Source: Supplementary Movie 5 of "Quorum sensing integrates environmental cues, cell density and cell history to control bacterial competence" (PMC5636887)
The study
The authors use batch cultures, single-cell microscopy and a mathematical model to study what controls competence (a transient state allowing DNA uptake) in the bacterium Streptococcus pneumoniae, and the role of its secreted peptide signal, CSP.

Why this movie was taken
It uses strains lacking the polysaccharide capsule, as a counterpart to a film of encapsulated strains. Two strains grow together on a polyacrylamide slide with C+Y medium, after acid preculture (pH 6.8) and transfer to pH 7.9. Both carry the late competence gene ssbB fused to gfp, so green reports competence. ADP151 (unencapsulated D39) can make CSP and has no red marker. ADP248 (unencapsulated, comC deleted) cannot make CSP and constitutively expresses a red fluorescent protein (mKate2), so red marks strain identity. Single panel: overlay of phase contrast, GFP and RFP. The printed clock runs from 0 to 230 min over 24 frames, about 10 min apart. Scale bar probably 5 µm, as in the companion movies.

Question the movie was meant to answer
In unencapsulated pneumococci, does the competence reporter switch on in each strain, and if so when, where, and with or without contact between colonies?

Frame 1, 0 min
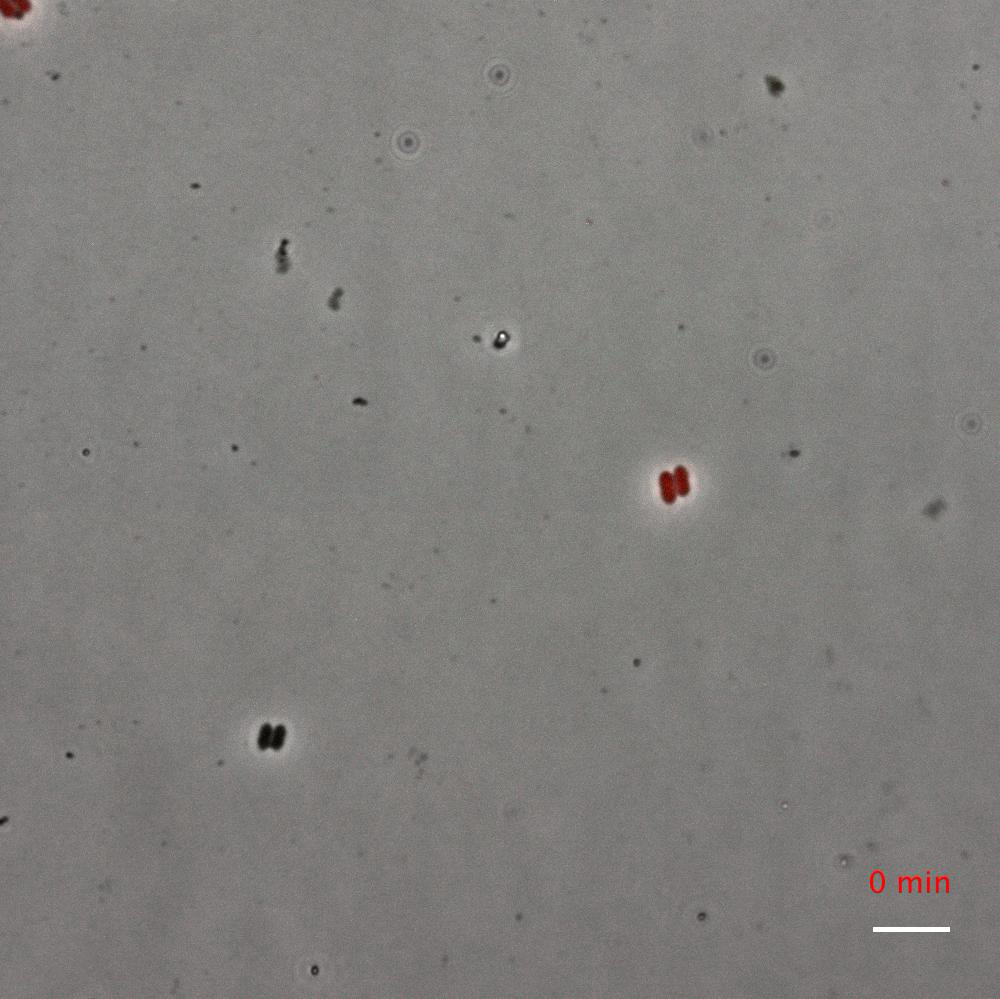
Two founder groups of pneumococci sit in the open field, not yet competent and not touching. The ADP151 founder, without mKate2, is a pair of short cells side by side. The ADP248 founder, marked by mKate2, is a similar pair roughly 30 µm away if the bar is 5 µm, and more ADP248 cells lie at the field's edge. Each short rod is probably a diplococcus, one cell partway through division.

From other work, the competence circuit is a positive feedback loop. The comC product is processed and exported by ComAB as CSP. CSP activates the membrane kinase ComD, which phosphorylates ComE, and ComE raises comCDE, comAB and comX transcription. The sigma factor ComX then switches on late genes such as ssbB, whose product protects incoming single-stranded DNA. GFP therefore reports a late step, delayed by transcription, translation and fluorophore maturation.

ADP248 lacks comC but should still sense CSP, so it serves as a receiver: any GFP there would imply peptide from ADP151, by diffusion or by contact. Acid preculture holds the loop down, and pH 7.9 permits it. Neither strain shows clear GFP now, consistent with an uninduced start. Without capsule, CSP retention at or release from the cell surface might differ.

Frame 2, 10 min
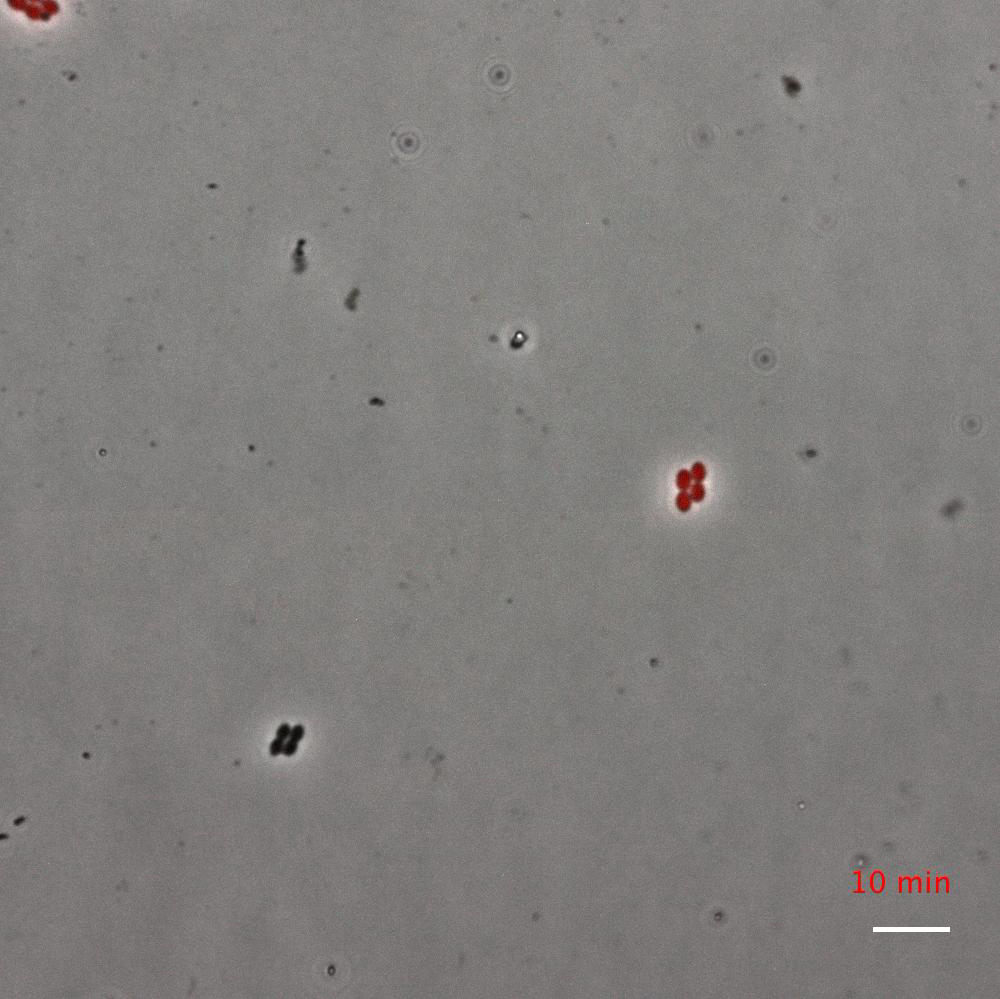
Both strains are growing and dividing without an obvious lag after the shift to pH 7.9. In each founder group the two side-by-side rods have lengthened and pinched at mid-length, so each group now reads as four rounded lobes. This supports the earlier reading that each rod was a cell partway through division. From other work, pneumococci build new wall at midcell, where an FtsZ ring organises peripheral and septal peptidoglycan synthesis; that machinery probably produces the constriction here, although the frames cannot show whether the daughters have fully separated.

ADP248 keeps pace with ADP151, so neither lack of comC nor mKate2 expression visibly slows its growth so far. Neither strain shows clear GFP. The competence loop is therefore either still below its switching point in ADP151, or only just starting, with the late ssbB reporter yet to accumulate and mature. The two groups remain about 30 µm apart, with no contact. More ADP248 cells are visible at the edge mainly because the field drifted.

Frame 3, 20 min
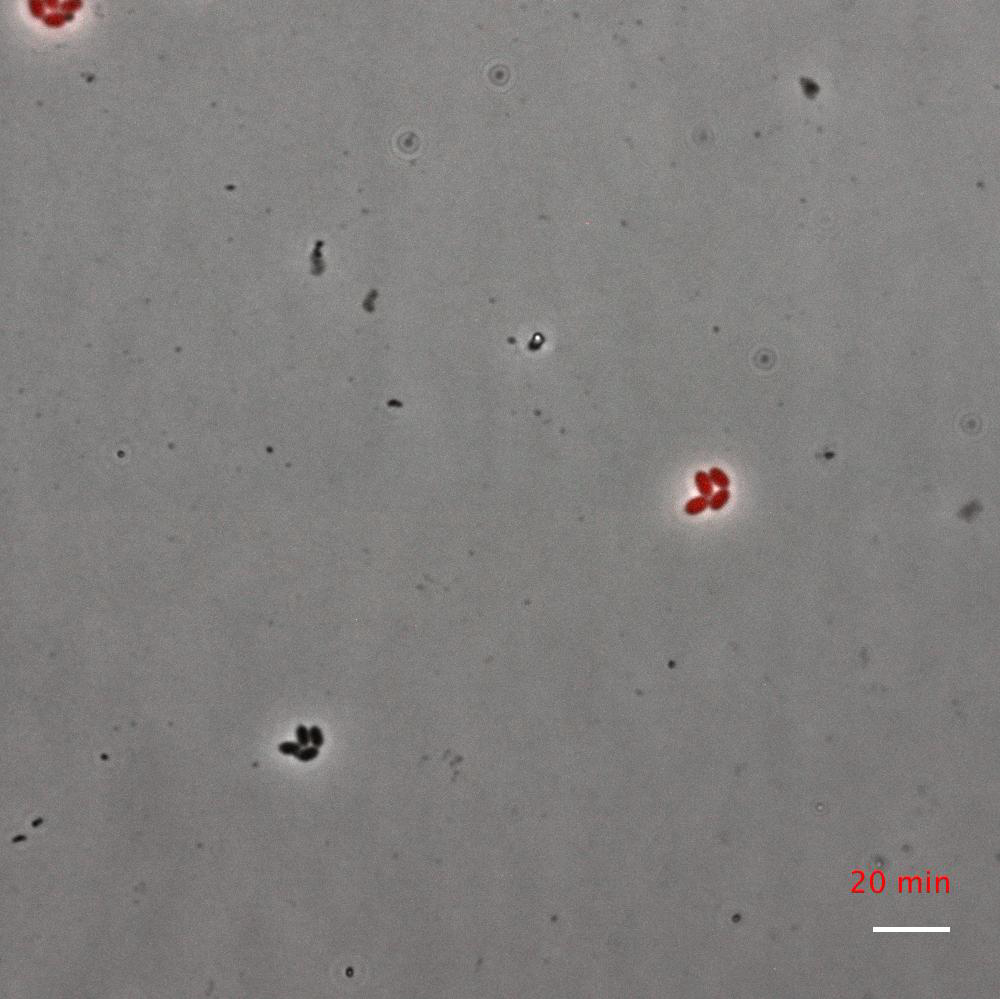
Each founder group is now clearly four cells, and all four are elongating. The lobes have become separate ovals and swung out of their two parallel rows, so sister cells sit at an angle while touching near their poles. This resolves the earlier doubt about whether the daughters were distinct: pivoting like this suggests that septation is complete or nearly so, with sisters perhaps held by a remnant of polar wall. From other work, hydrolases such as LytB cut that last link. Elongation while sisters stay joined probably pushes them into the bent arrangement.

ADP151 and ADP248 remain at a similar stage, so making CSP or not still has no visible effect on growth. Neither shows clear GFP. After 20 min at permissive pH, ADP151 has not visibly reached late competence, although ComE activation below the reporter's reach cannot be excluded. The groups are still about 30 µm apart, without contact.

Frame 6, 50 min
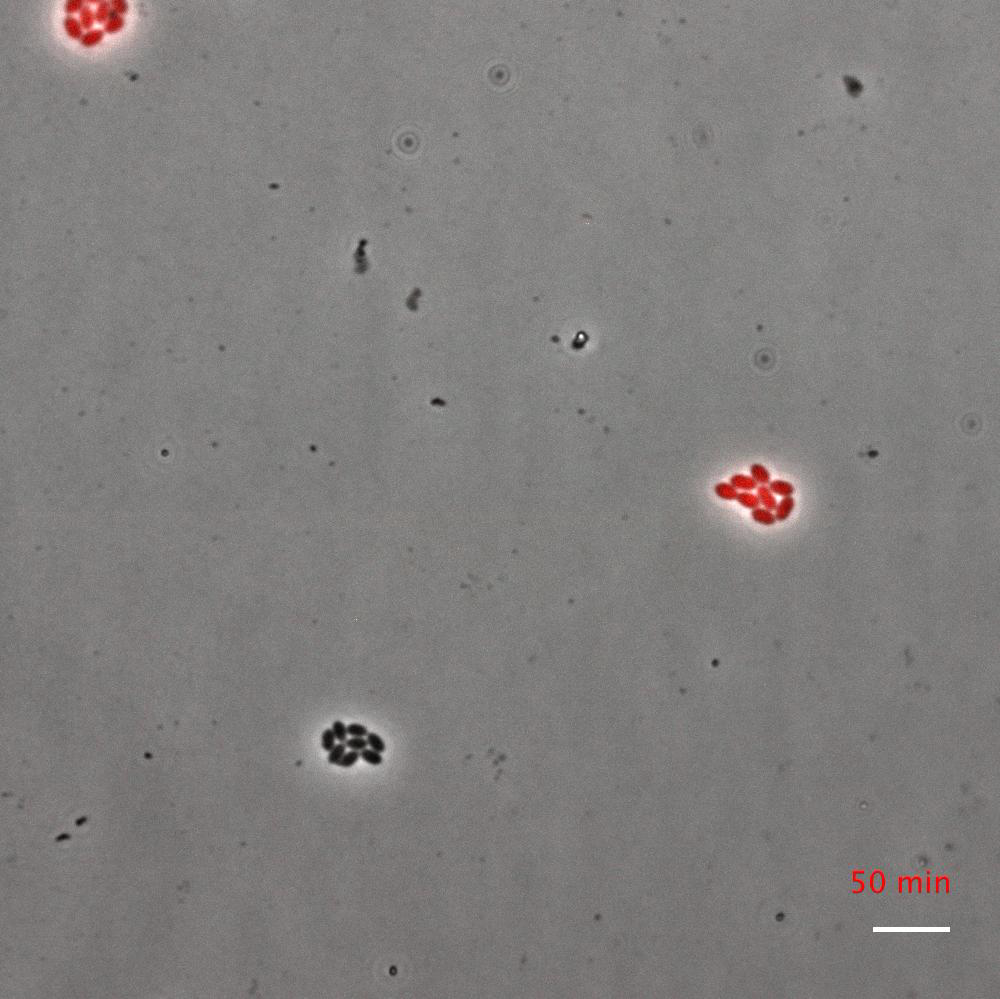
Both strains have completed about one more round of division: each founder group has gone from four cells to about eight, with most of the new cells already recognisable by 40 min. Cell area grows about 1.75-fold in 30 min in both, so biomass doubles in roughly 35–40 min; growth is brisk and still matched between ADP151 and ADP248. Each group first folded into a compact cluster, then spread into a loose single layer of separate ovals with small gaps. Elongating cells probably push their neighbours outward, while residual polar links or surface adhesion keep kin together without a capsule.

Neither strain shows clear GFP. From other work, late transcripts peak about 13 min after added CSP [PMC3661451], so even allowing for GFP maturation, ADP151 had probably not passed its switching point by about 30 min. Each division adds a CSP producer, but eight cells may still make too little peptide, especially if it diffuses away. ADP248 remains about 27 µm from ADP151, so contact-dependent activation has not yet been tested.

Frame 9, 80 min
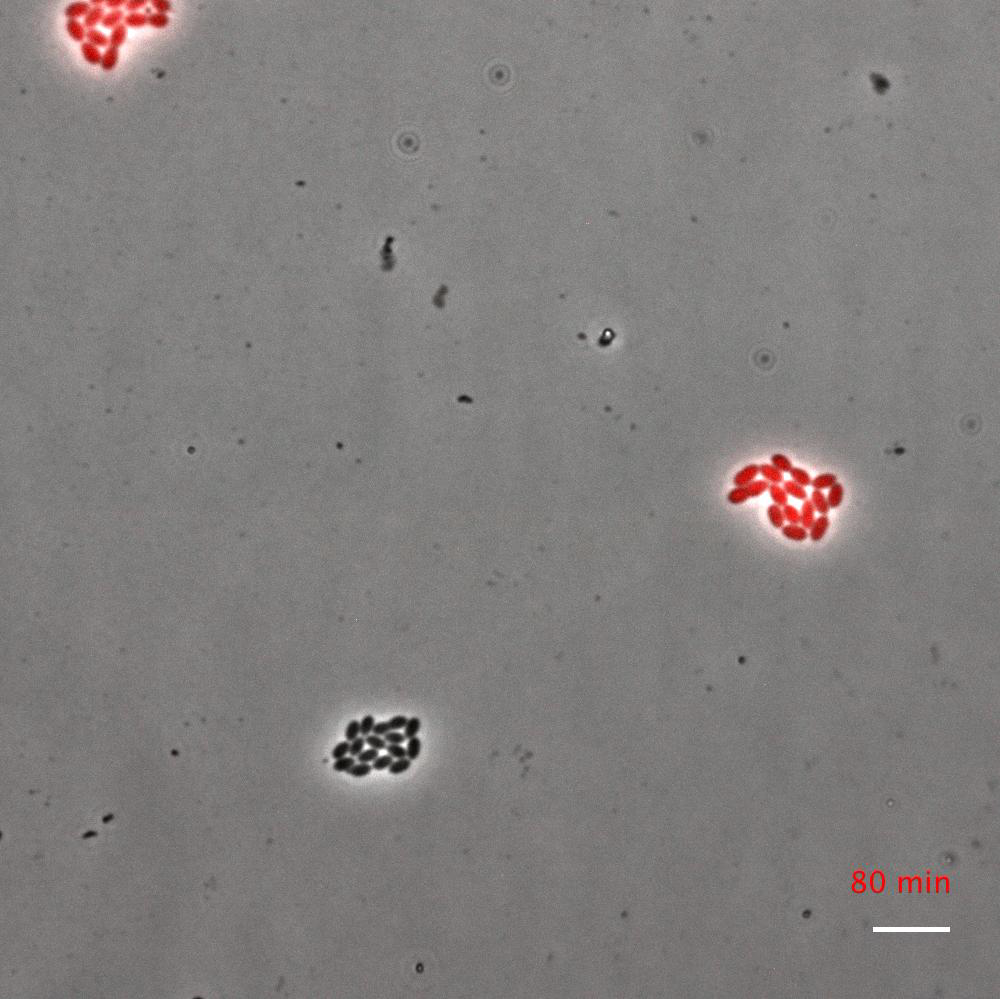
Both strains complete one more division cycle without visible late competence: each group goes from about eight cells to sixteen in roughly 30 min. Cells lengthen by 60 min, many are pinched at midcell by 70 min, and by 80 min the daughters are distinct ovals. The near-synchrony probably reflects recent descent from few founders. ADP248 brightens slightly in mKate2, so synthesis and maturation more than keep pace with dilution by growth. It spreads into a more open, bent layer, whereas ADP151 stays compact; this could be chance.

Neither strain shows clear GFP, although ADP151 now has twice as many potential CSP producers. From other work, the early competence protein ComM delays division [PMC5696345], so this uninterrupted cycling fits an uninduced state without proving it. The gap has narrowed to about 25 µm between facing edges. Free peptide should diffuse that far within seconds to tens of seconds, so if CSP is released, low production and dilution are likelier limits than travel time.

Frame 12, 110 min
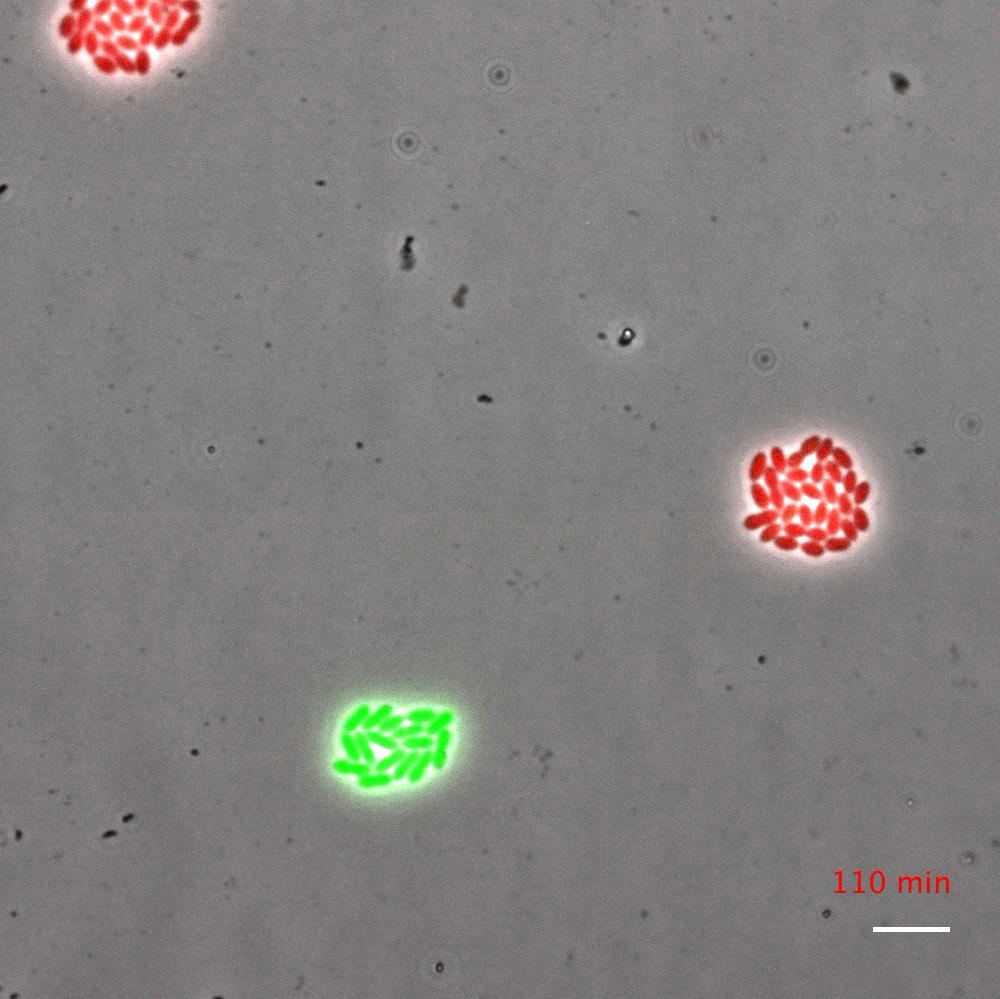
The ADP151 colony switches on late competence almost as a unit. At 90 min, all its cells carry some SsbB-GFP, unequally, many with one bright spot near mid-cell; by 100 min essentially all are intensely positive and the display is already saturated. The spots suggest SsbB gathering at one site, but need not mark incoming DNA: from other work, its partner DprA forms such foci even when uptake is blocked [PMC7665891]. Allowing for expression and maturation, the loop probably tipped around 70–85 min.

ADP151 also stops dividing but not growing. Its roughly sixteen cells only elongate through 110 min while its cell area rises about 1.6-fold, as in ADP248, which doubles in number. This fits ComM, which from other work blocks constriction in competent cells [PMC5696345].

ADP248, about 22 µm away, shows at most a first hint by 110 min: one cell on the facing flank looks faintly tinted. Peptide from ADP151 is thus mostly retained or diluted at that distance, although a delayed response is possible. From other work, unencapsulated pneumococci, including a D39 derivative, keep most CSP on their cells [PMC4927155]. ADP151's activation, at least, needed no contact with ADP248.

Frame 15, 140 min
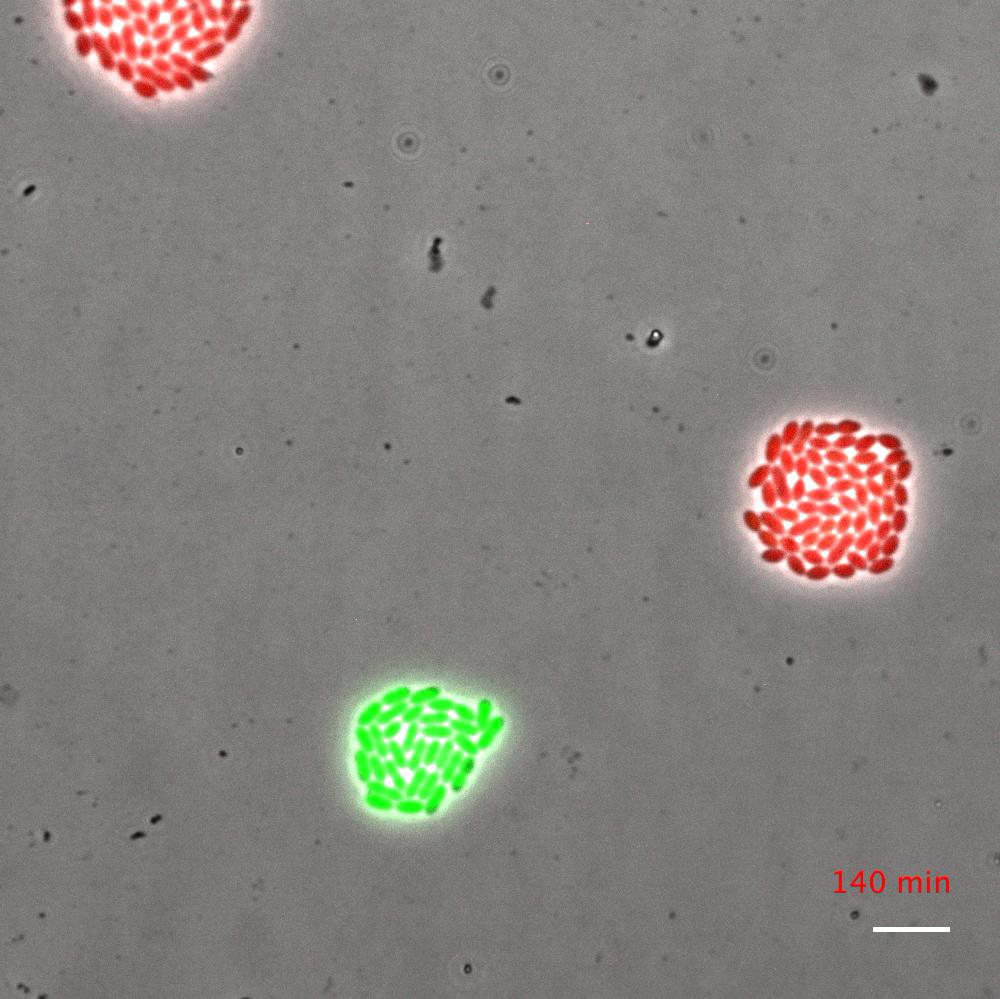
The ADP151 colony resumes dividing while still loaded with SsbB-GFP, so its halt was a delay, not an arrest. Its roughly sixteen elongated cells become nearly thirty by 120 min and about thirty-seven by 140 min, so the division missed earlier happens almost together once the block lifts. From other work, competent cells lengthen only their first cycle, from about 30 to over 40 min [PMC5696345]. DprA shuts the loop down by binding phosphorylated ComE, with late transcripts gone within about 20 min of added CSP [PMC3661451]. That may be complete here, but persistent GFP cannot show it, because stable SsbB-GFP would outlast transcription. A few ADP151 cells at the margin now show darker patches through the saturated signal, possibly early dilution by growth.

ADP248 nearly doubles without a visible pause. One elongated cell on its flank facing ADP151 stays faintly tinted at 120–130 min, and GFP across the colony creeps just above its earlier level. This is weak and near the detection limit, but it hints that a little peptide crosses the remaining 20 µm. Most CSP is probably still cell-retained or too dilute, and contact remains untested.

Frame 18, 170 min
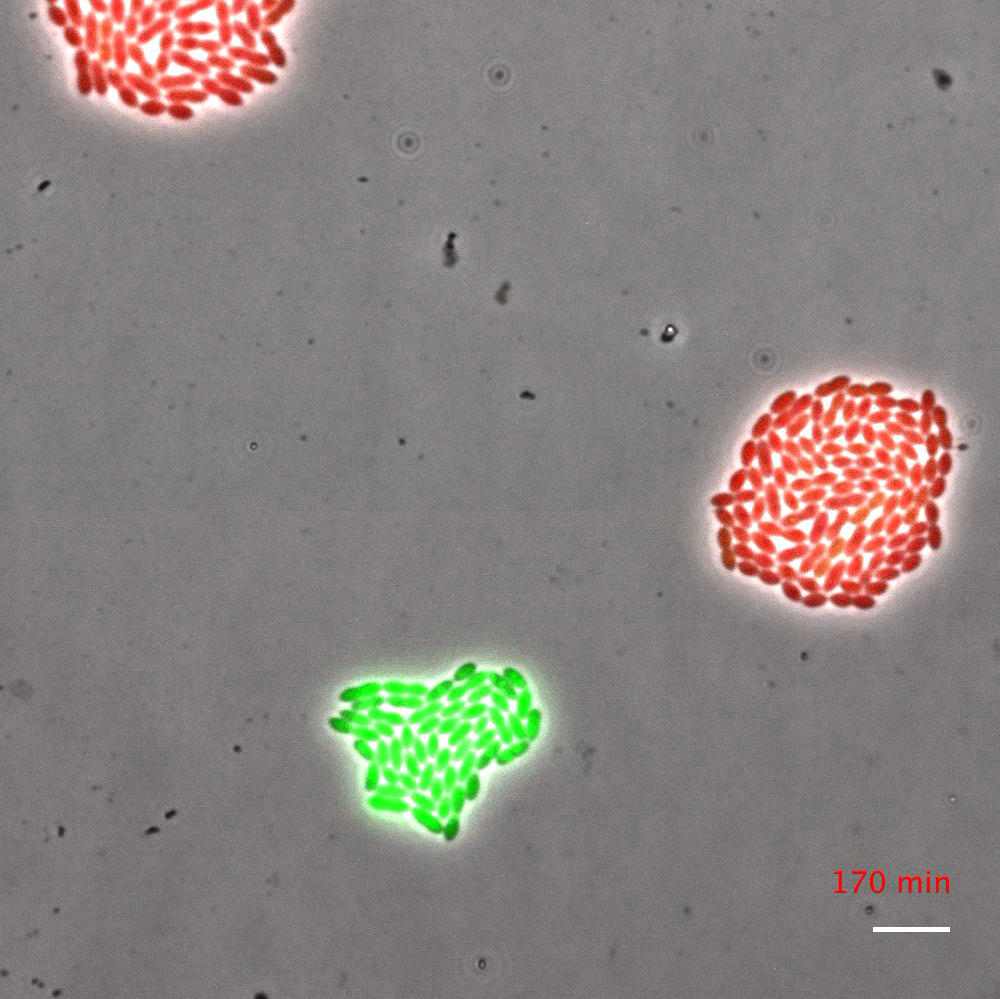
ADP248 cells now clearly switch on ssbB without touching ADP151. GFP tints one or two interior cells on the side toward ADP151 at 150 min, then more cells, including a pair on the facing margin by 170 min, when about a third of the colony's cell area is above its earlier background, up from a few percent. The more distant ADP248 colony, nearly 40 µm from ADP151, starts faintly too, with one spotted cell at 160 min. The nearer gap is about 15 µm, so some peptide probably diffuses across. In the same study's films of the encapsulated comC mutant alone, no such rise occurs in 170 min, which argues against peptide-independent firing, though that strain has a capsule. Because ADP248 lacks comC, its responders cannot pass on new CSP, which could explain weak, uneven induction instead of ADP151's colony-wide switch. Unequal ComD/ComE levels may set which cells respond.

ADP151 grows only about 1.6-fold, against nearly two-fold for ADP248; its competence episode may still be costing growth. GFP visibly fades in many cells at its margin. That fits dilution of stable SsbB-GFP after the loop shuts down, with crowded interior cells still saturating the display. ADP248's faint response brings no colony-wide division delay.

